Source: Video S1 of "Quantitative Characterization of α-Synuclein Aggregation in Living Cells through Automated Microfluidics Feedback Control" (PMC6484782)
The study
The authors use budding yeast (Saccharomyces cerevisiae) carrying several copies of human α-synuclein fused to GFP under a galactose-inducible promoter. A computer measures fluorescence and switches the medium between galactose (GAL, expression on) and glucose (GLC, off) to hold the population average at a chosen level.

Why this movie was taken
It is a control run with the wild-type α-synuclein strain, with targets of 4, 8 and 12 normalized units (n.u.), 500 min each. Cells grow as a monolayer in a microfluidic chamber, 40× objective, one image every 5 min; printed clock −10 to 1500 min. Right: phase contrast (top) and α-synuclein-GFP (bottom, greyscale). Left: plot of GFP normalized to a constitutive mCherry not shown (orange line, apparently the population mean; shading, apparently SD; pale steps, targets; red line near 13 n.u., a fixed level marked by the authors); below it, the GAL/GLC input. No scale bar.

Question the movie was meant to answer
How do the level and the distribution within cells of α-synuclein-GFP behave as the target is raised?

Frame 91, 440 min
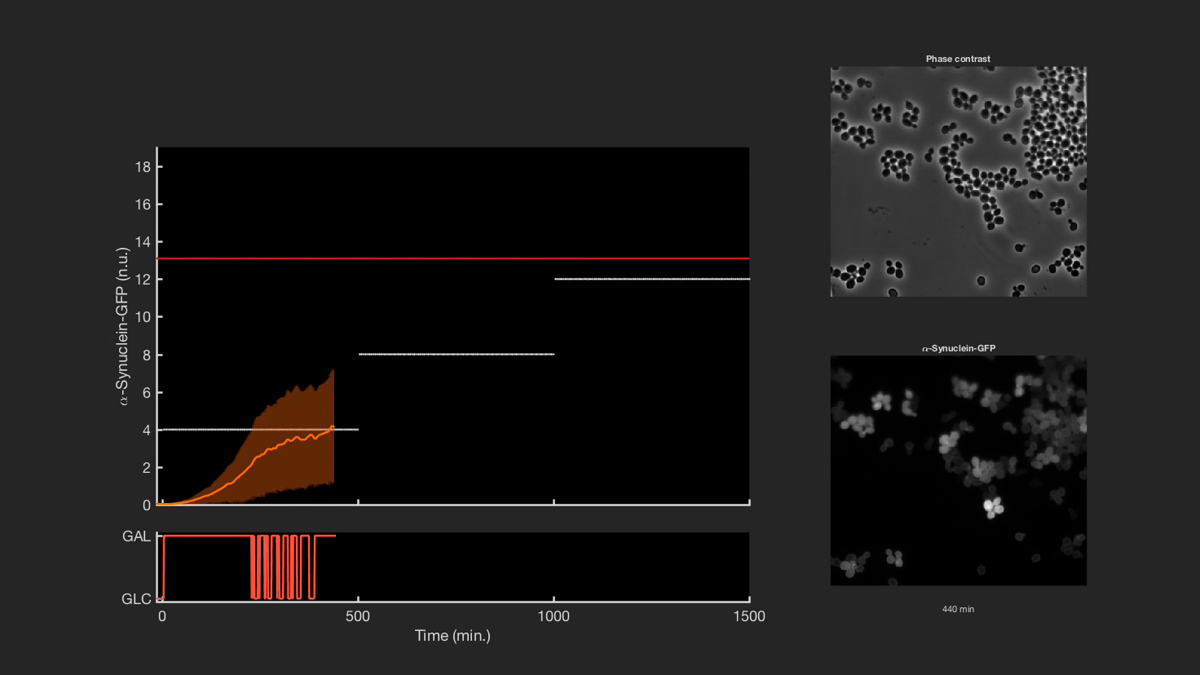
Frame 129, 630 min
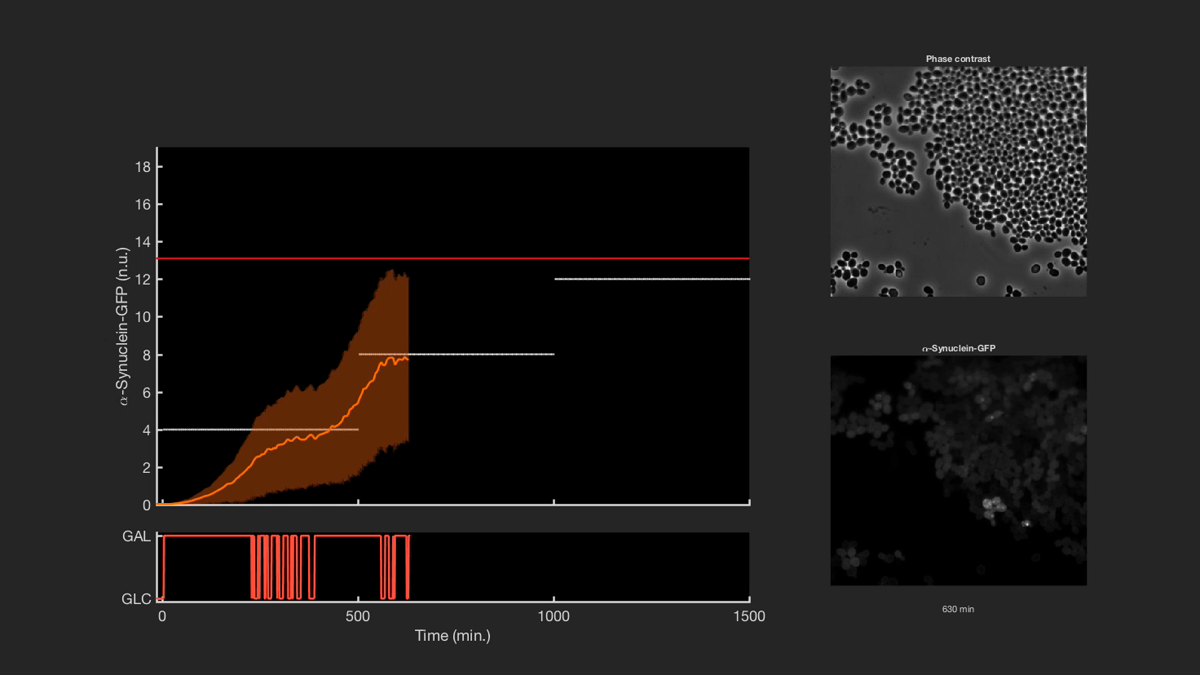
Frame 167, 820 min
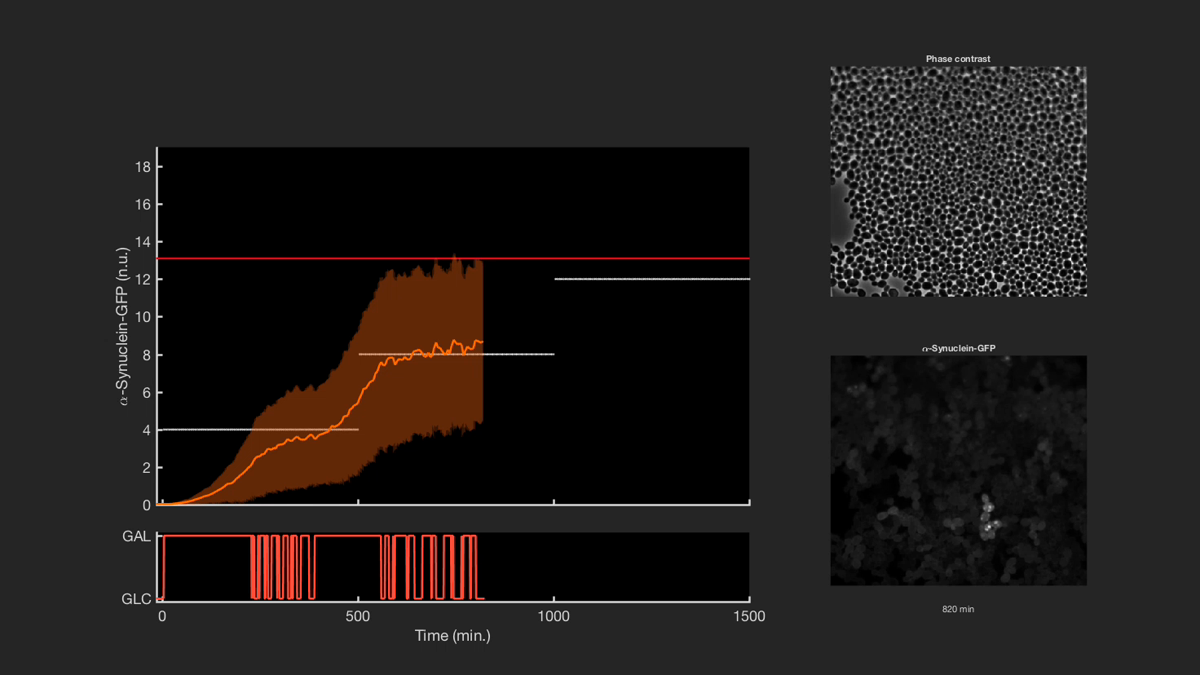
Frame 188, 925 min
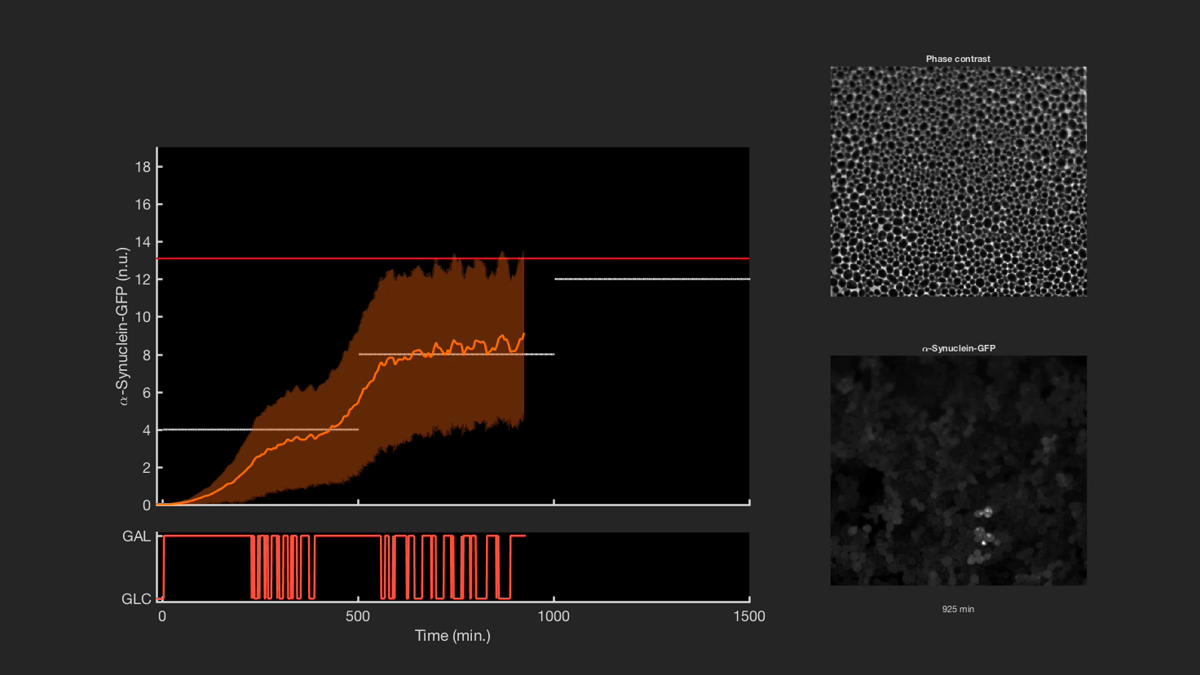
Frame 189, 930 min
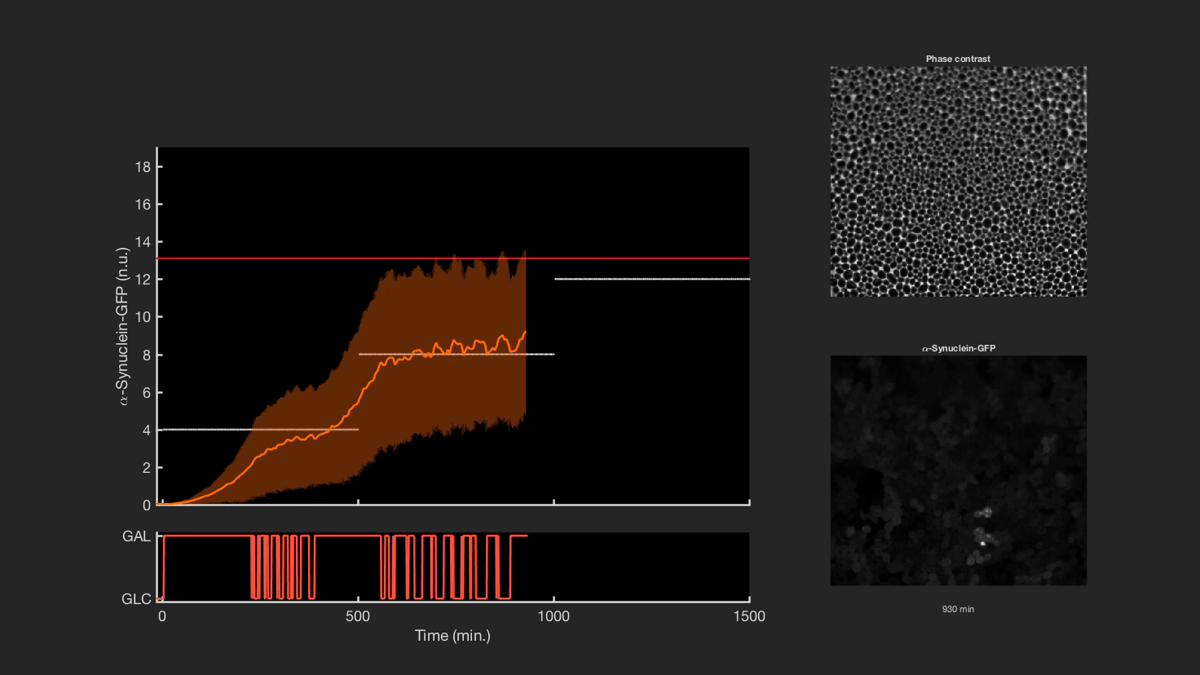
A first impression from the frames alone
The one family that first forms α-synuclein foci stays small while the sheet grows around it. Seen: one of four equally bright relatives gains a compact point near 480 min, the whole family looks spotted by 630 min, and it remains only a small set of clusters at 925-930 min although surrounding cells fill the field. Inference: at the roughly 190 min doubling of neighbours, four cells should give clearly more descendants by then. Focus-bearing, high-expressing cells may therefore divide more slowly, or their descendants may fall to ordinary brightness and go uncounted. The first is a within-field cost of wild-type α-synuclein; the second is asymmetric inheritance. Both contrast with the population, which is not visibly arrested.

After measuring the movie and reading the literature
Clump-bearing yeast family: growth shortfall small and uncertain
The first yeast family to form α-synuclein clumps ends up with about 11-12 visible cells where the wider sheet's growth predicts about 16, but the shortfall nearly disappears against its immediate surroundings, one relative was swept away uncounted, and slower division after clumping is already in the paper.

Whether this family really divided slowly cannot be settled from this movie. The effect it would illustrate is already in the source paper.

What is seen: at 440 min the family is four very bright cells. A spot appears in one daughter at 475-495 min while its relatives stay smooth until about 560 min. Between 505 and 510 min another member, already with a focus and a bud, is shifted away and later leaves the field; the first reader did not count it. The four that stay become about 11-12 brighter cells by 930 min (one family, counted by eye).

How that compares depends on the control. The wider sheet doubles every 188-208 min from 605 to 925 min, predicting about 16 cells. But the sheet immediately around the family barely spread at 705-805 min and then spread normally; with those rates about 13 cells are expected. Spread can understate division where cells pack, so neither figure is final, and crowding-matched neighbours could not be tracked in the dense sheet.

Within the family, one large focus-bearing mother buds about every 200-250 min, while two dimmer daughters without clear foci become four within about 130 min. That fits the paper, which reports WT cycles lengthening from 110 to 145 min after inclusions, with 6% of cells stopping. It also fits the second idea, that some daughters become dimmer and are easily missed. With so few cells, neither cause is tested.

Tracking back, both founders show no bud from 165 to about 345 min, while their GFP rises from 1.2-1.5 to more than five times the field median without a focus. The founder pair of the A53T movie shows the same order, in a field that is slow throughout. This would suggest that a pause drives accumulation, but the group test is negative: 18 bud-free WT cells gained no more GFP than 23 budding ones (0.89 against 0.82-fold, p=0.72), and Fig 5C shows an A53T cell dividing regularly up to the threshold. It stays an observation on two founder pairs chosen for being brightest.

Verdict: focus onset and a small bright family are real; the growth deficit is at most 1.3-1.4-fold and may be local crowding; one lost relative and dim daughters explain part of it. The nearest known result is the source paper's Fig 4E, and little is left as new. Bud intervals before and after inclusion in the authors' 53 WT and 64 A53T tracked cells would decide both questions.

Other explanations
1. No real slowing: local crowding, displacement and undercounting. For: local rate predicts about 13 against 11-12 counted. Against: spread may underestimate division there. About 45%.
2. Foci slow division. For: the published average. Here one lineage without a clean before/after contrast. About 40% for this family.
3. Pause first, foci second. For: founders 2 of 2 in WT, and the founder pair in A53T, show no bud for about 180-200 min while GFP rises, before foci. Against: among 41 tracked WT cells (165-345 min) the 18 without a detected bud gained no more GFP than the 23 with one (median fold 0.89 against 0.82, p=0.72; twofold gain in 4 of 18 against 6 of 23; a check, both founders correctly scored bud-free). Earlier versions also null. Paper Fig 5C shows an A53T cell dividing regularly while rising to threshold. About 12% as a cause.
4. Diffuse α-synuclein toxicity: GFP was only 1.2-1.5 times the median when the bud-free interval began. About 10%.
5. Old or large mothers being slow anyway: both large, age unknown. About 20% contribution.
6. Galactose growth lag ended by glucose pulses: buds come after pulses start in both movies, but 23 of 41 neighbours budded meanwhile. About 10%.

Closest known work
PMC6484782 (source; opened): slower but continuing division after inclusions in the same experiment set; pooled cells, not this family. What is left: only the description of one family and its founders' bud-free interval.
PMC4635334 (opened by keyword): yeast mothers keep an age-associated deposit; not α-synuclein.
PMC6612645 (opened by keyword): α-synuclein causes S-phase arrest in stationary-phase yeast; not growing single cells.
PMC7598927 (abstract only): damage retention and daughter rejuvenation model.

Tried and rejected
Watershed counts as neighbour rate (doubling 244-405 min): dense sheet undercounted, replaced by flow divergence. Two weak bud/neighbour tests (a check missed founder A): replaced by birth detection, still null; its positive control at 345-440 min caught founder A's bud (370 min) but not a bud of B, so it misses some births. A check crop misregistered, not used. Absolute GFP not used because gain changes. The claim in my first draft that the family is clearly slower than its neighbours is withdrawn after a check. Searches found no report of a pause before α-synuclein foci; titles and abstracts only.

